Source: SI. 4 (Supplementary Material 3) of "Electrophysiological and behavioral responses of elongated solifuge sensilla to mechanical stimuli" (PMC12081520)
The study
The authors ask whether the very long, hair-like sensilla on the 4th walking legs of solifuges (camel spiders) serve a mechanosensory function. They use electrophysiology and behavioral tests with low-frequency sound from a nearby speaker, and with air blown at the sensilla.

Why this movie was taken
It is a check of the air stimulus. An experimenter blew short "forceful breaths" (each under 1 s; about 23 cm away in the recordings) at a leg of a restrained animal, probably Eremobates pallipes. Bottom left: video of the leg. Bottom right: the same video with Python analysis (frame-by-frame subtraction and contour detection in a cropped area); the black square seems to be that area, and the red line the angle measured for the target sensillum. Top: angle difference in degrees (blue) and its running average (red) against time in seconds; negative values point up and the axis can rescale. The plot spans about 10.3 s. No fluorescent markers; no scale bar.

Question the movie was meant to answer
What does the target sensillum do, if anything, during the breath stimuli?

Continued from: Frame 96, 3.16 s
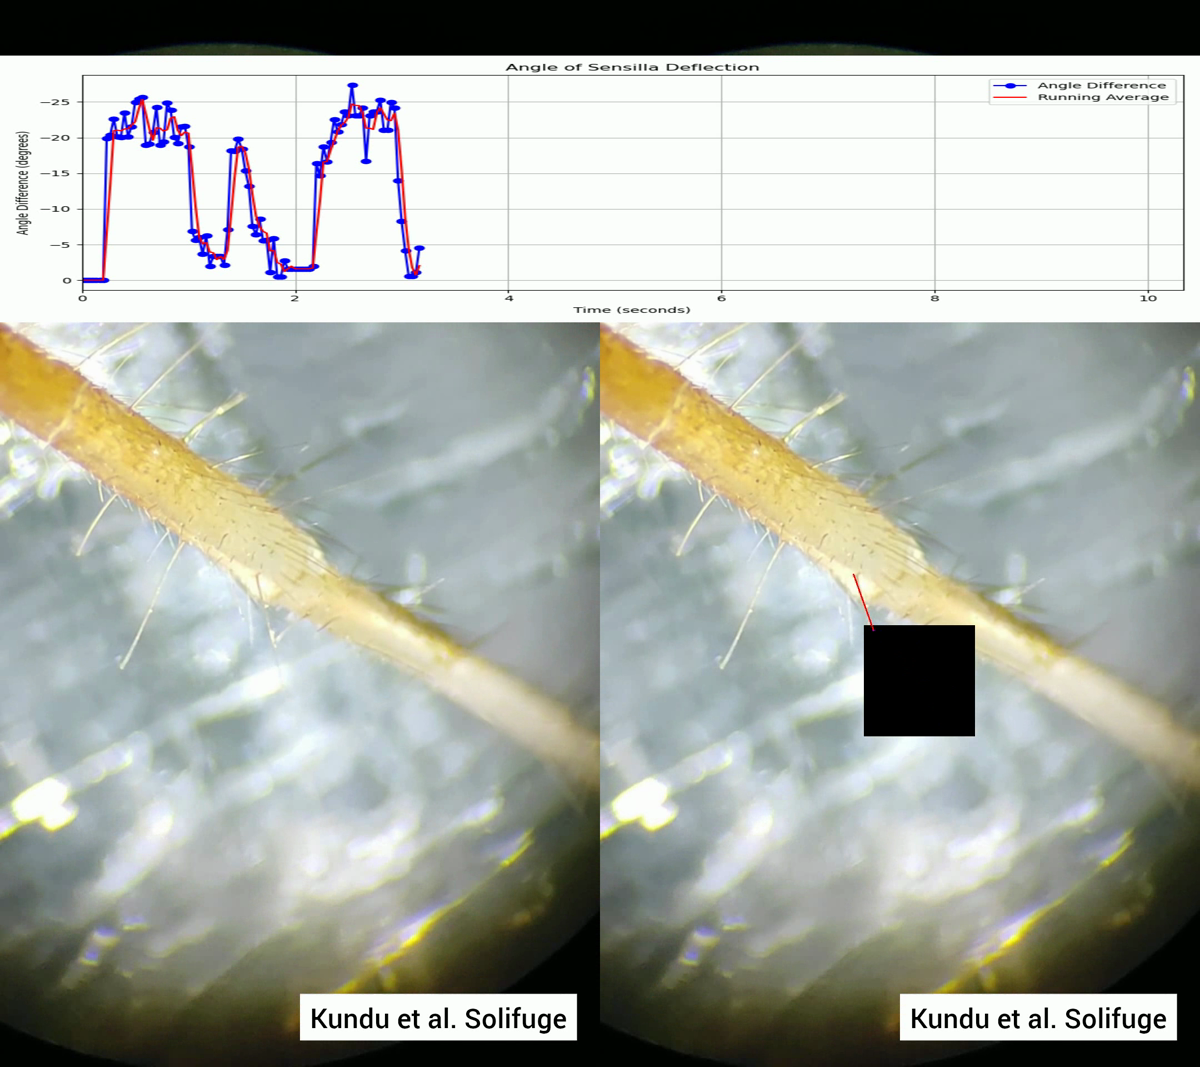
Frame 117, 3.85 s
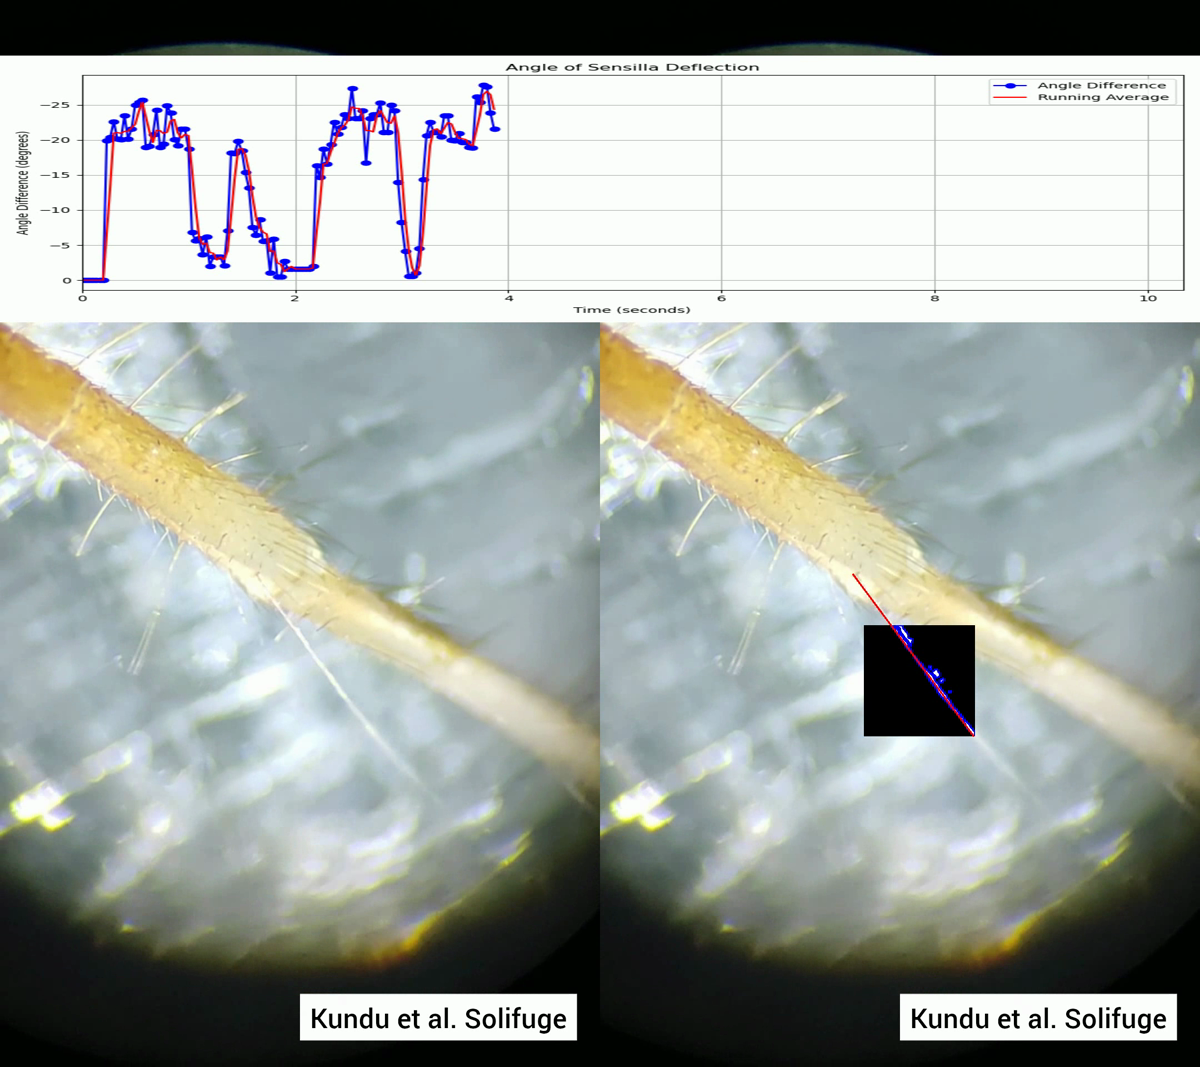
A fourth airflow has deflected the target sensillum, which is held toward the leg tip again only moments after recoiling. The trace climbs from about −4.5° past −20° in roughly 0.1 s, then stays mostly between −19° and −23°. The similar tilt suggests that earlier bending left the socket with little lasting change. The leg stays in place while the thicker sensillum upstream leans toward the tip by a varying 5° to 12°, so shared drag remains the best explanation.

Around 3.7–3.8 s the trace swings to about −28° before easing to −21.5°. The shaft itself lies clearly closer to the leg then, about 7° beyond its plateau, so a stronger puff really bent it further. The thicker sensillum, which had eased back, leans further at about the same time. The socket therefore yields beyond the usual 20° to 25° when drag rises.

The fine shaft above the joint stays out of sight throughout this deflection, consistent with a second hair kept bent or vibrating by the same air.

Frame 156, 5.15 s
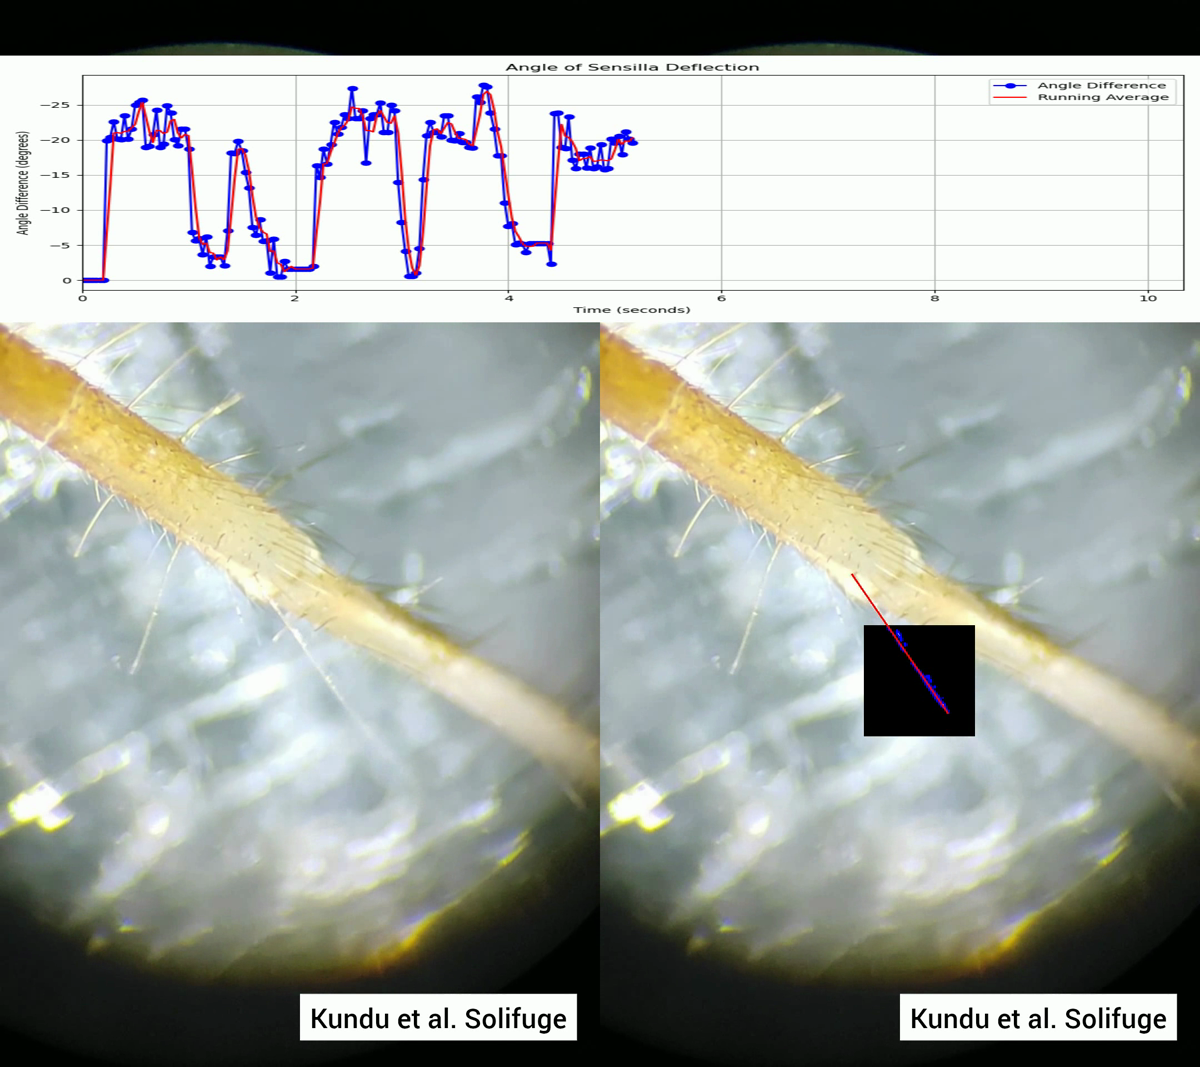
The target sensillum completes another cycle: it recoils when the fourth airflow ends, rests, then is deflected by a fifth, so its socket shows no sign of losing its elastic return. The trace falls from about −21° to −5° within roughly 0.2 s, then jumps to nearly −24° in one or two video frames near 4.4 s. The flat −5° between them comes from an empty analysis area while the hair hangs at its usual rest position, so it is no evidence of incomplete recovery.

The tilt now appears graded by the airflow. The trace eases to about −16° to −19°, then deepens to about −20°. The shaft's own slant supports this, easing by about 4° and then recovering most of that. The thicker sensillum upstream likewise relaxes and then leans further toward the tip, while the leg stays in place, so the drag on both hairs probably weakened and then strengthened.

The fine shaft above the joint reappears near the end of the recoil, stays visible through the rest, and vanishes when the target is deflected again. This second hair, on the opposite side of the leg, thus follows the same cycle of airflow.

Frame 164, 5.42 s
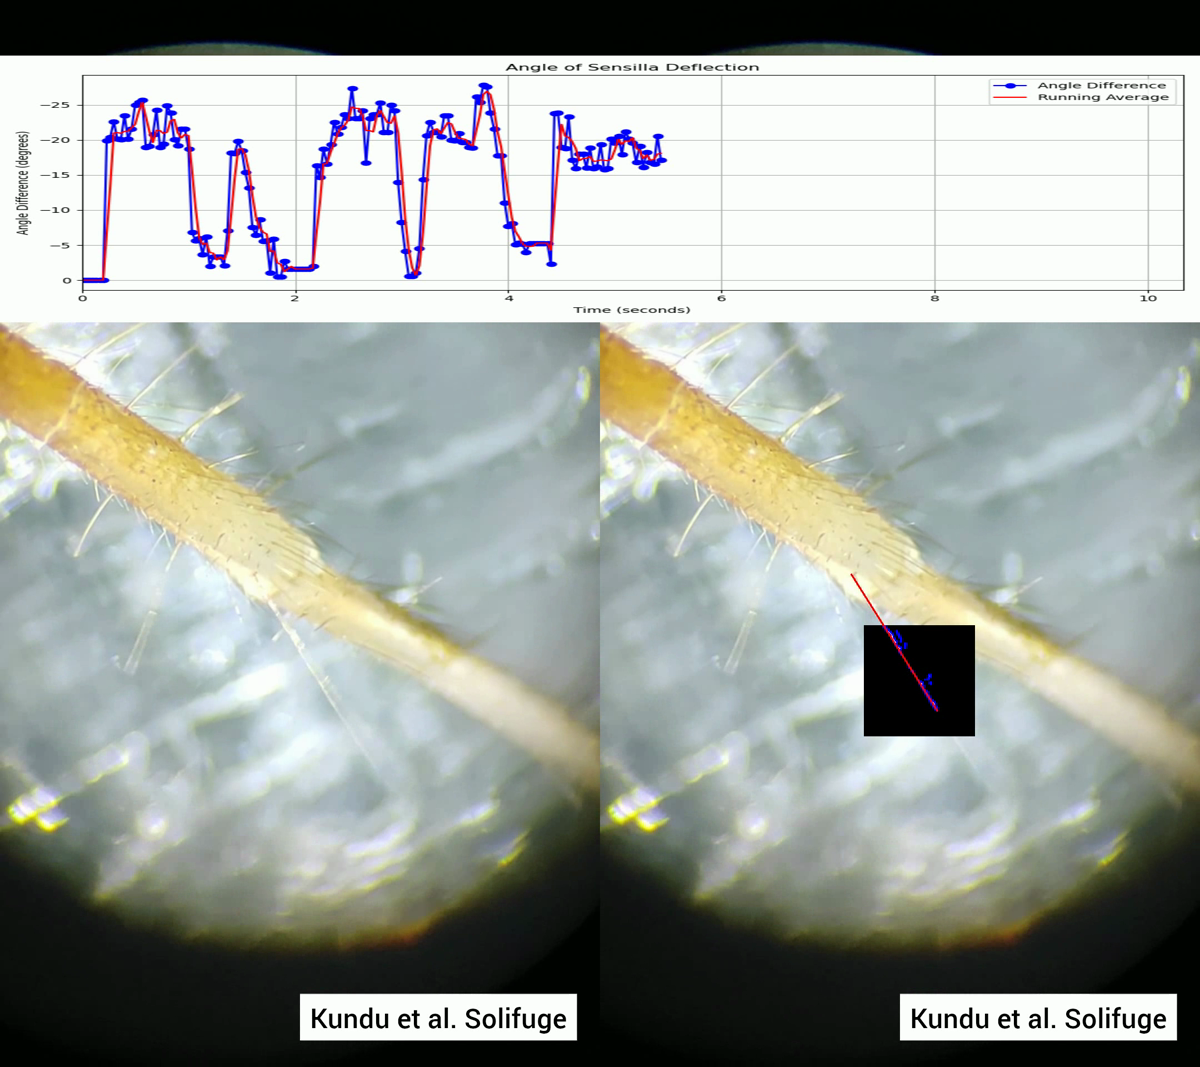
The target sensillum stays bent toward the leg tip without recoiling, so drag from the fifth airflow probably still balances its socket's restoring torque. The leg holds still, the thicker sensillum upstream keeps nearly the same lean, and the fine second hair above the joint remains out of sight, so air is probably still moving past all three. This deflection has now lasted about 1 s, so it may reflect a longer breath or two gusts run together, with the second around 5.0 s.

The trace varies between about −16° and −20.5° with no clear trend. The long shaft alternately sharpens and fades while keeping nearly the same slant, within about 4°, which fits vibration or movement through the focal plane. Subtraction marks its disappearance as strongly as its appearance, so the single jump to −20.5° is at most a brief flutter rather than a new puff.

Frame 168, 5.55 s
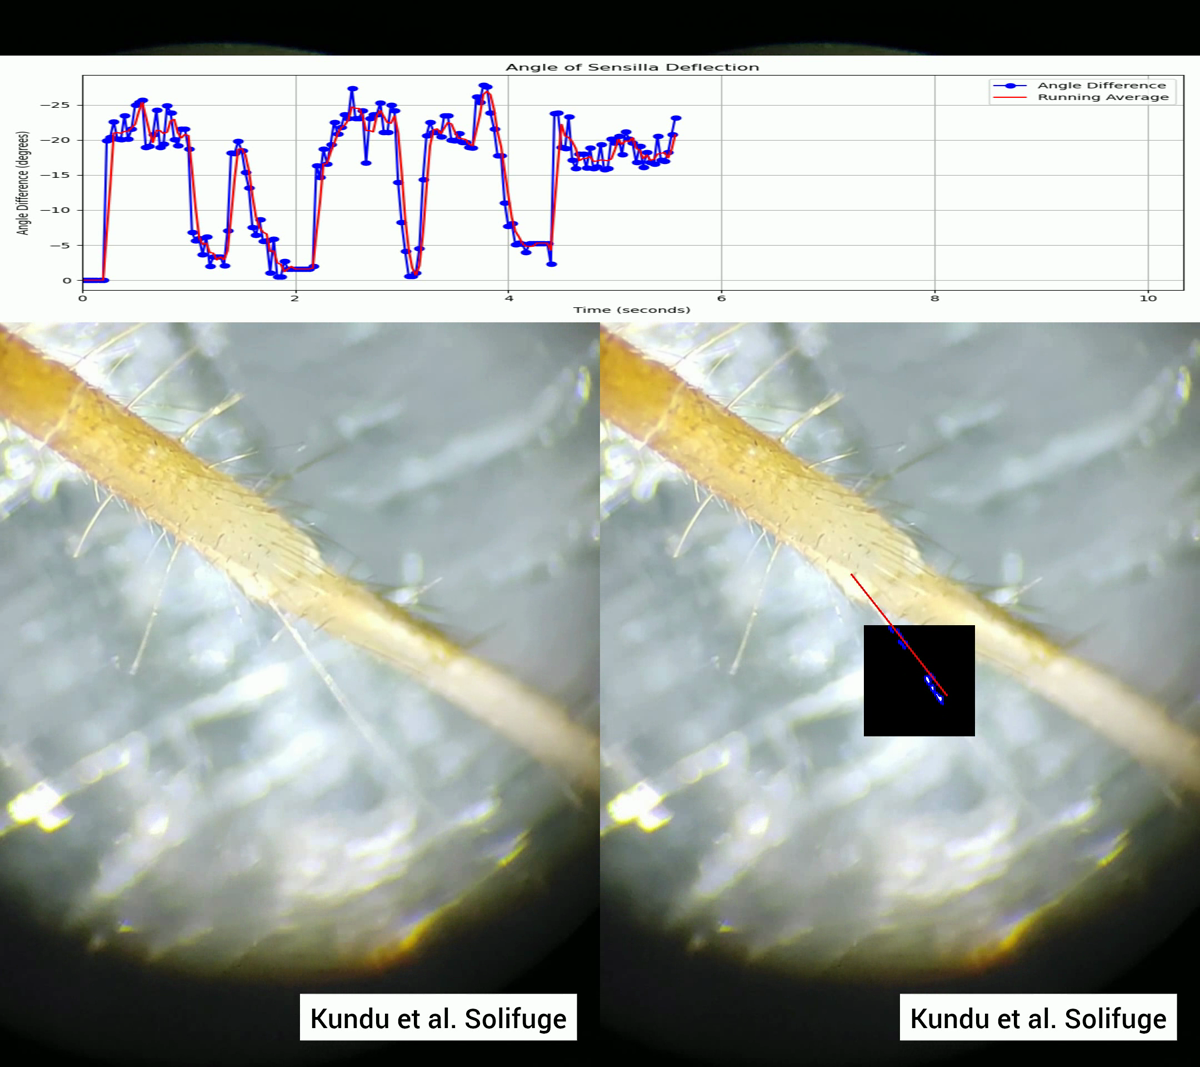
The target sensillum tilts a few degrees further toward the leg tip without first recoiling, probably because the airflow strengthens or a new puff follows the fifth before drag can fall. The trace goes from about −17° to −23° over roughly two to three video frames, and the long shaft itself lies closer to the leg than before. Partway through this change, the subtraction shows two parallel outlines, the pattern expected when a shaft leaves one position for another. That makes this a better-supported movement than the isolated −20.5° point, which had fallen straight back to −17°, although the exact angle is still rough.

The leg holds still, so the extra tilt is again passive. The thicker sensillum upstream becomes sharper but hardly changes its lean, perhaps because it is stiffer or the added airflow is local. With the deflection now lasting over 1 s, longer than the stated breaths, overlapping gusts look more likely. The socket evidently has room to yield beyond its earlier plateau.

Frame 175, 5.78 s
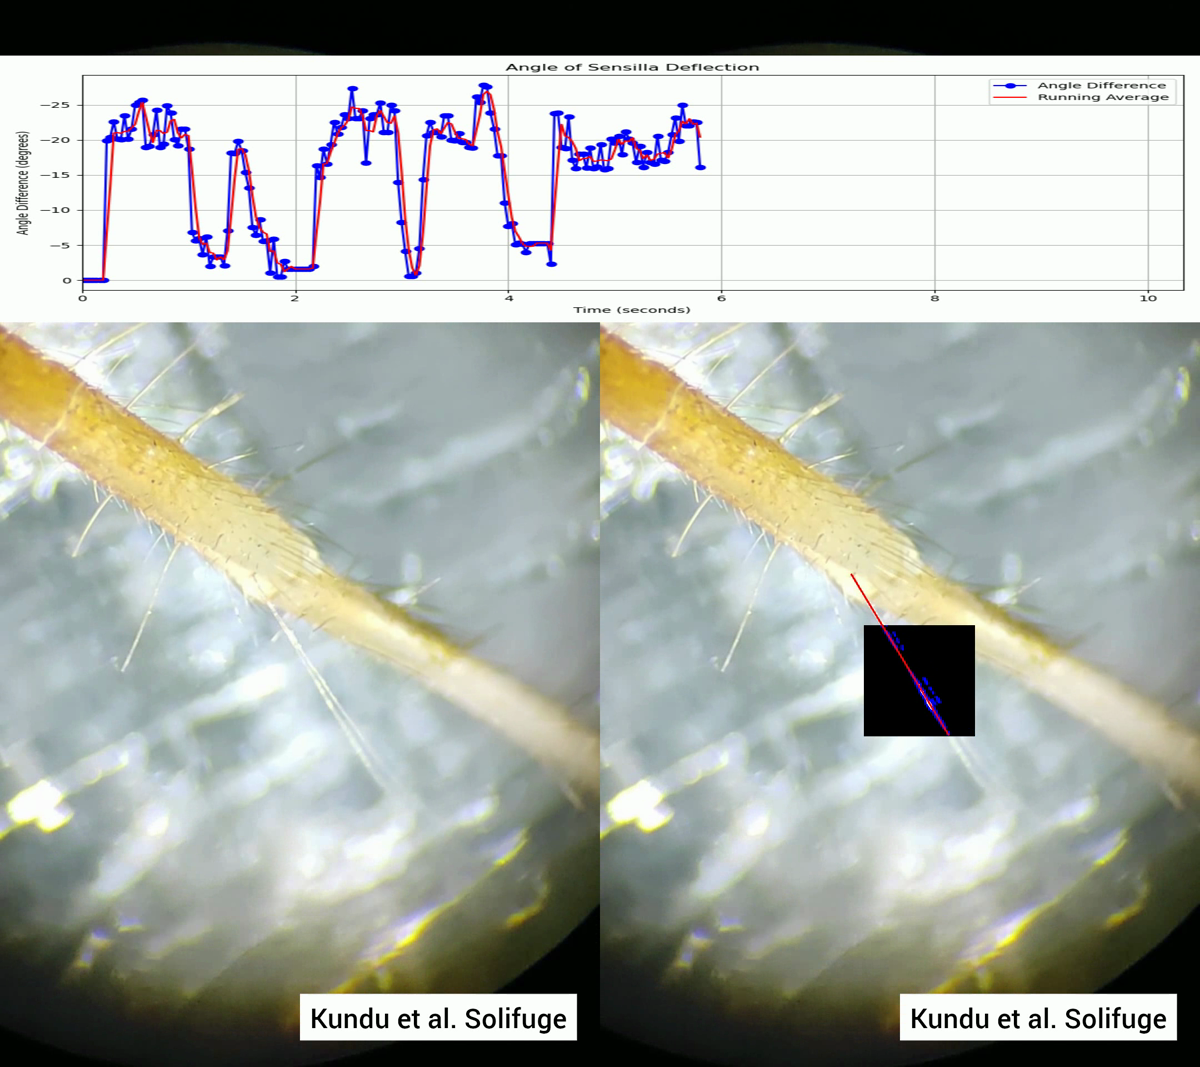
The target sensillum deepens its tilt only briefly, for about 0.2 s, then starts to swing back away from the leg tip, probably as the added gust weakens and the socket's elastic torque overtakes drag. The trace stays mostly between −20° and −25°, then drops from about −22.5° to −16° in one video frame. The shaft itself takes a steeper slant, so the movement is real. It probably starts a frame earlier than plotted: subtraction then shows two parallel outlines, while the fitted line still follows the one nearer the leg.

The thicker sensillum upstream leans about 10° toward the tip during the gust, more than before it, then swings back by about 8° just before and during the target's first release, while the leg stays put. A shared rise and fall in airflow therefore fits better than a local change at the target. The −25° peak comes from an almost empty analysis area, but the shaft does lie a few degrees closer to the leg during this gust than on the earlier plateau.

The shaft now looks doubled, probably because it moved or vibrated during the exposure. It remains well short of rest, so this could be the start of full recoil or only a lull between gusts.

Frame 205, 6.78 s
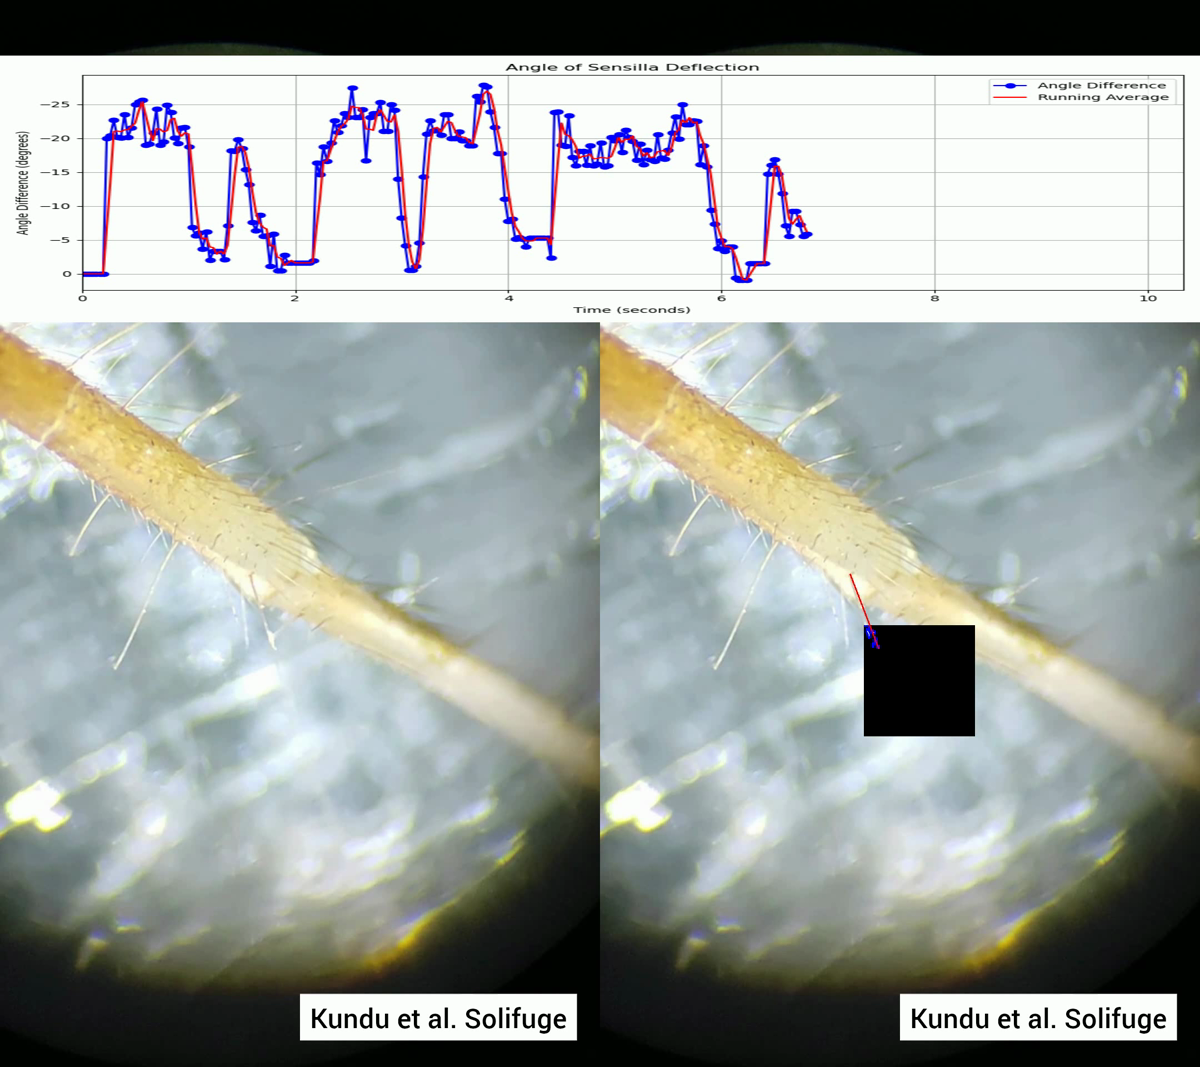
The target sensillum completes the recoil that had just begun, rests, then yields to a short sixth airflow, so the 5.78 s movement was the start of release rather than a lull. The trace falls below −5° in about 0.2 s and reaches rest by about 6.1 s. The small excursion past 0° comes from an almost empty analysis area and doesn't establish overshoot.

Near 6.4 s the trace jumps to about −15°, peaks near −17°, and falls to about −6° within 0.2 s. The long shaft slants toward the leg tip, then remains faintly visible at a steeper angle, only about 10° from rest, so the decline is partly real return. Like the second response, this one is brief and smaller, probably a weak puff. The thicker sensillum upstream leans only 3–4° and returns with it while the leg stays put, again favouring shared drag.

The fine second hair above the joint shows clearly during the rest and vanishes with the new deflection. It does not return with the target: it is only glimpsed, with its outer part bent toward the leg tip. Weak air is therefore probably still moving, and the fine hair seems to respond to flow that leaves the target only slightly tilted and the thick hair nearly at rest. The last −9° to −6° values come from edge scraps over the target's base, so they fit a small remaining tilt.

